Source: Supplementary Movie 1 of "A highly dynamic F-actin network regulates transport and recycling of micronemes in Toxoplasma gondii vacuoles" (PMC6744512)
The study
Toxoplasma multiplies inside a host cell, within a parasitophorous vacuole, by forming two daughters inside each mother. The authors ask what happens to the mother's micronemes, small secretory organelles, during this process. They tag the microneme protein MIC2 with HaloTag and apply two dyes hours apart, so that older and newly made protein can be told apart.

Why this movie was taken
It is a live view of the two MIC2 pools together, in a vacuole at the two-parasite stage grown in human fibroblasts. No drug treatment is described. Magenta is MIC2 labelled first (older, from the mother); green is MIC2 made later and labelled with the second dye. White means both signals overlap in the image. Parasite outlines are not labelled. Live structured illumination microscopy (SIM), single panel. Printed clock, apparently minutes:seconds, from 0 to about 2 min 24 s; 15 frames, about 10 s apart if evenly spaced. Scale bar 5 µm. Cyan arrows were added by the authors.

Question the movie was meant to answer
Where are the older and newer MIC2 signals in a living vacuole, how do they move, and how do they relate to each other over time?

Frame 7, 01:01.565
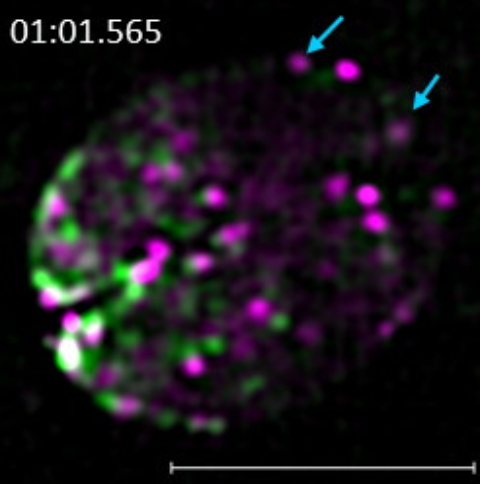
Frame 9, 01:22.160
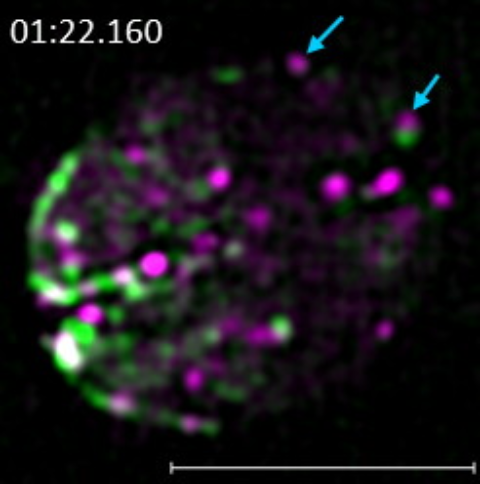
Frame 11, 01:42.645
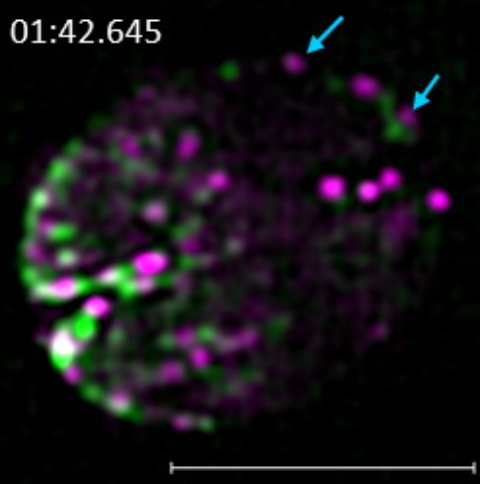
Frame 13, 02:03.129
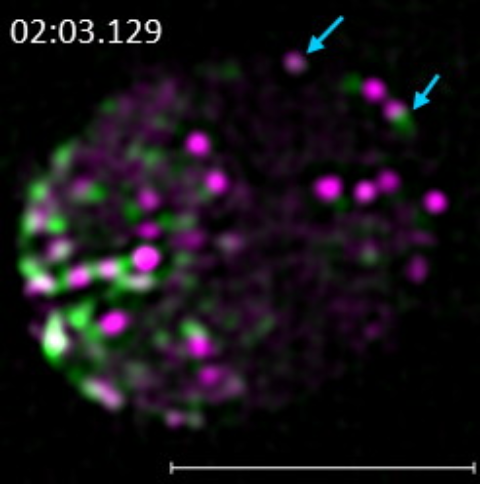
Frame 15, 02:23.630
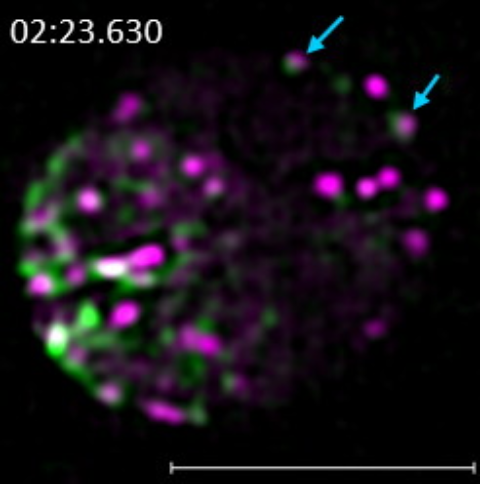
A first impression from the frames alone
An older-MIC2 deposit forms at the apical store, detaches and moves inward. Seen: an older-rich deposit appears on the cleft face (frame 7), spreads (8), rounds up against a newer neighbour (9-11), sits in the cleft (12), then lies inside the lower parasite (13-15). Inference: maternal micronemes may be leaving the stored apical pool by retrograde transport. Because the deposit sits between both parasites in frame 12, and older patches lined the opposite face in frame 5, exchange between the parasites cannot be excluded. Ten-second sampling leaves the identity between frames 11 and 13 uncertain.

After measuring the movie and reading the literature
Old adhesin spot moves from parasite's front store
Once, in one living Toxoplasma vacuole, a bright spot rich in older MIC2 protein appeared at the edge of a parasite's front-end store and 80 seconds later lay about 1.2 micrometres from it, probably through vesicle movement of a kind the paper already describes.

This is one event, in one of two parasites in one vacuole. The tests that would settle it (fast 3D tracking, membrane and actin labels, photoconversion of one store) cannot be run on this file.

The lower parasite keeps a bright cap of MIC2 at its apical end, older and newer protein mixed. A new older-rich peak appears at the cleft-side edge of the cap in frame 7, joined to it. By frame 9 it is a separate spot that keeps its size (0.33-0.41 µm) to the end. Its distance from the cap's own centre goes from 0.39 to 1.16 µm and its basal-ward coordinate rises at every step, so image drift is not the explanation.

Several measurements count against a firm reading. At frames 7-8 three older-rich peaks become one. Four peaks in frame 6 could be its source: two in the lower store, 17 and 26 px away, and two on the upper parasite, 38 and 41 px away. Between frames 12 and 13 the spot jumps 0.40 µm and changes direction while its distance from the cap stays flat. Nothing is left behind and nothing bright was waiting, which favours one object, but an 18% chance match is possible. The display is clipped, the spot holds some newer signal, and the newer-rich neighbour is also partly displaced from the cap. Selective release of older protein is therefore not shown. The "cleft" position is only about 0.2 µm beyond the newer-MIC2 rim, so the spot may be at the lower parasite's surface.

I favour ordinary movement of a vesicle cluster away from the apex within the lower parasite (about 60%, inferred). A swap between deposits in one optical plane is the main rival (22%); crossing from the other parasite is unlikely (5%).

One of four other movies opened shows something comparable. In Movie 6, MIC2 held near an apical end leaves along F-actin and one particle reaches the residual body. Its MIC2 is not dated, and the other three movies were only sampled. The paper plots these runs in Fig. 3f,g and describes multidirectional trajectories. Actin disruption leaves MIC2 concentrated apically, but nothing tests actin in this event.

The nearest paper opened is the source itself. What remains new is small: an older-rich spot leaving a mixed-age daughter store, where the model draws recycled MIC2 arriving. The paper uses this movie for associations elsewhere. Fig. 2, the fixed dual-label figure, was read only as text and legend.

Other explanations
(1) Different deposits pass through focus or take each other's place (about 22%). For: three peaks collapse to one at f7-f9; no depth information; f12-f13 is the largest step and changes direction. Against: smooth f9-f12 and f13-f15, constant size, no leftover or waiting spot at f12/f13.
(2) A vesicle from the lower parasite's cytoplasm or deeper part of the store passed by (about 13%). For: an interior older-plus-newer peak lies at (92,324) in f5 and (97,328) in f6, 26 px from the f7 spot. Against: a similar interior peak is still there at f7 (93,332), separate from the new spot, so that one probably did not become it.
(3) It came from the upper parasite's face, i.e. exchange across the apical cleft (about 5%). For: f6 peaks on that face at 38 and 41 px; the f12 spot is beyond the lower green rim. Against: lower-store peaks are nearer (17 and 26 px), the f7 spot is joined to that store, and the paper's exchange routes are basal.
(4) Drift, shape change or misregistration: rejected as the main cause. Store-relative distance grows by 47 px; red-green offsets are mostly 0-3 px, one about 6 px in f5.

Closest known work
Nearest: PMC6744512 (source, opened). Same protein and kind of vacuole; reports multidirectional MIC2 transport and plots runs from near an apical end to the residual body (Fig. 3f,g). Left as new: only that the departing spot is rich in older MIC2 and leaves a mixed-age store (n = 1).
PMC5375643 (opened by keyword): GAPM1a-YFP vesicles move directionally outside parasites and actin allows exchange between parasites. Differs: not micronemes.
PMC7880465 (opened by keyword): Rab6 vesicles move anterograde and retrograde and switch direction; cites microneme recycling. Differs: not stored MIC2.
PMC7255593 and PMC4134349: seen as search results only, not opened.

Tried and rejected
Drift as the cause: store-relative distance still grows.
Chance linking: assignment plus an occupancy null favours one object, but an 18% chance match does not exclude a swap.
Falling store signal as proof of release: older signal in the store box falls from 115 (f7) to 65 (f14), but it was 109 at f10, after separation, recovers to 81 at f15, and newer signal falls too (143 at f11 to 113 at f14). Not used; it counts against a simple release reading.
Brightness conservation: not testable because of clipping.
Extracellular placement from rim profiles: undecided.
My first draft said no inbound spot was seen in f5-f6; the peak list shows an interior peak there, so that was withdrawn. It also wrote "older-only" and "newer MIC2 stays"; both are narrowed because the spot has mixed signal and the neighbour is partly displaced.
Literature: six searches, open-access titles and abstracts only; no report found of older micronemes released from a daughter's apical store.

